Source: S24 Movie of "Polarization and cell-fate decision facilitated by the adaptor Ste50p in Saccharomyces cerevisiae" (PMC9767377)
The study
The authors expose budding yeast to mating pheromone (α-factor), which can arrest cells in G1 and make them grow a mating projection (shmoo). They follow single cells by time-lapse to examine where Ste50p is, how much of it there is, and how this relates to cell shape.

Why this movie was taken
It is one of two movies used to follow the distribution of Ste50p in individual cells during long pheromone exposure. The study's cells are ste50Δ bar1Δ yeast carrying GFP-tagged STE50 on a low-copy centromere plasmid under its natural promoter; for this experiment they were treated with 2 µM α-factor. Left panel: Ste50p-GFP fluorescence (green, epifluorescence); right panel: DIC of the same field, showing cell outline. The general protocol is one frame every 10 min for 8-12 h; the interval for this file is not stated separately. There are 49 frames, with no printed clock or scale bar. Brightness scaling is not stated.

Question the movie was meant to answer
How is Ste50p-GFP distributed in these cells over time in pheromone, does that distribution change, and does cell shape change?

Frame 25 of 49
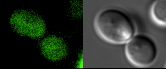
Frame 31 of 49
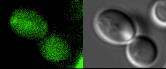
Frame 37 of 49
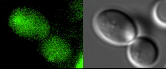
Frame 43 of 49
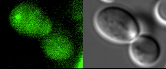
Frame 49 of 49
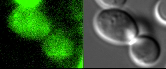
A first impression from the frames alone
Ste50p forms a recurrent focus near one pole that never leads to a projection. Frames: Ste50p-GFP is biased toward the far half from about frame 29. Within that half a compact focus is seen at frames 35-37, loosens at 38-40, is compact again at 42-44, weakens by 46 and surges at 47. The location is nearly constant, while DIC granules there rearrange and the pole stays rounded. Established: Ste50p can bind Cdc42p through its RA domain, and polarity sites in pheromone can be unstable. Inference: this may be a site that recruits the adaptor in pulses of tens of minutes (if frames are 10 min apart) without capturing growth. The inset position also fits an internal compartment, a condensate, or cytoplasm wedged beside the vacuole. A remembered position with an unstable amplitude is not explained by simple diffuse localisation.

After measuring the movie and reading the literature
A protein spot returns without cell outgrowth
In one pheromone-arrested yeast cell the adaptor Ste50p gathers into a spot near one end, blurs once for about three frames and sharpens again at the same place without a projection forming; the source paper already prints this cell as one of its foci that fail to polarize.

In pheromone, yeast assemble patches of polarity proteins at the cortex, and usually one becomes the site of a mating projection. The first reader saw a Ste50p focus in S24's larger cell that recurs at one place and never leads to growth. The tests that would say what it is (z-stack, membrane or polarity marker, vacuole dye, free GFP) cannot be run on these files, and the one test of cortical position that could be run came out against a rim patch.

What is seen, in 1 cell with 1 gap: the focus exceeds the maximum of a spot-free neighbouring cell in 4 of 4 frames at 41-44, in 2 of 4 at 34-37, and in 0 of 3 at 38-40. The first episode is therefore weaker, but the strongest spot lies within 2.5 px of the same site in 12 of 12 frames (31-37, 41-45) against a 2.3% disc. Core/ring ratio goes 1.49, 1.27, 1.73 with separate intervals. Clipped frames near 22-29 also cross the null, so earlier detections are not used. No projection forms by eye.

The gap is a spread rather than a clear loss: the core dims while the surrounding shell and far-half share hold. That does not support pulsed recruitment. DIC contrast and sharpness do not shift at 38-40, though they do at 47-48, so drift alone is less likely but not excluded in one inclined plane every 10 min. The frame 47 surge is broad, affects both ends and comes with a new DIC ring and a saturated neighbour; a vacuole or focal-plane change is the inferred cause.

Position: S23 patches lie 0.36-0.49 of the half-width inside the outline, this focus 0.49-0.74. It is deeper, which favours an internal body or a patch seen face-on. S23 patches also grow steadily. Loss and return repeats in 0 of 5 movies; a focus without projection in 1 of 5. S19 shows that cytoplasm beside a vacuole can make a bright cap.

The paper (PMC9767377) has the main point: it cites S24 for patches in arrested cells that never polarize, and Fig 5 Part II F cell 4 at 410 min matches this cell. Fig 4 and S1, S3 and S4 Fig texts add nothing on it. Erratic polarity clusters in mating yeast are established. What is left is one loosening and return in one cell. I keep an ordinary weak patch as the likeliest single reading, at only 0.42, with an internal body (0.28) and vacuole-side cytoplasm (0.23) open.

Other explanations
1. Internal compartment, condensate, deposit or autofluorescent body (0.28). For: deeper than S23 rim patches by matched rule, single spot, fixed place. Against: no DIC body stays at the mark; a solid body would not spread in focus. No GFP-free or free-GFP control movie is listed.
2. Cytoplasm beside a vacuole (0.23). For: vacuole-shaped GFP voids early in this cell; the S19 daughter has a lasting polar cap, 1.7-1.9 times median, anticorrelated with DIC (-0.30 to -0.52 at frames 36-48; 0.01 at 28). Against: at 41-44 the spot is only about 6 px across and no vacuole outline surrounds it. Leading reading for frames 47-48 (0.7, inferred).
3. Focus or tilt drift as sole cause of the gap (0.25; overlaps 1 and the kept reading). For: one inclined plane every 10 min; far-half signal conserved. Against: GFP edge width 4.25, 4.17, 4.16 px, DIC rim contrast 185, 185, 186 and DIC sharpness 8.4, 8.9, 8.5 across 34-37, 38-40, 41-44 show no shift, while rim contrast (209) and sharpness (11.0) do detect the 47-48 change; GFP edge width (3.9) does not, so it is a weak proxy.
4. Noise or display artefact (0.05 for 41-44).

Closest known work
Nearest: PMC9767377 (opened): same cell, same focus, same failure to polarize. Left as new: one gap with return at the same site, in one cell, untested in cause. PMC9027094 (opened, passages): mating yeast have an indecisive period when polarity clusters appear, move and disappear; sites vary. PMC10569529 (opened, passages): models erratic assembly-disassembly of Cdc42 clusters that relocate. PMC6070293 (search opening only): exploratory patches in fission yeast.

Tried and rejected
Free 2D Gaussian fits hit their width bound in many frames, so fitted flux was dropped for fixed-radius shells. The first watershed failed at 47-48 once the neighbour touched. The saturated corner neighbour was not used as an exposure control. The first S23 inset comparison used different thresholds and looked compatible with a rim patch; the matched one does not, so the patch probability was lowered. Fold-change of total Ste50p was not attempted (clipping, unknown scaling). S16 scan: 0.13-0.35, no compact focus. Detection before frame 31 was set aside because clipped frames also cross the null.

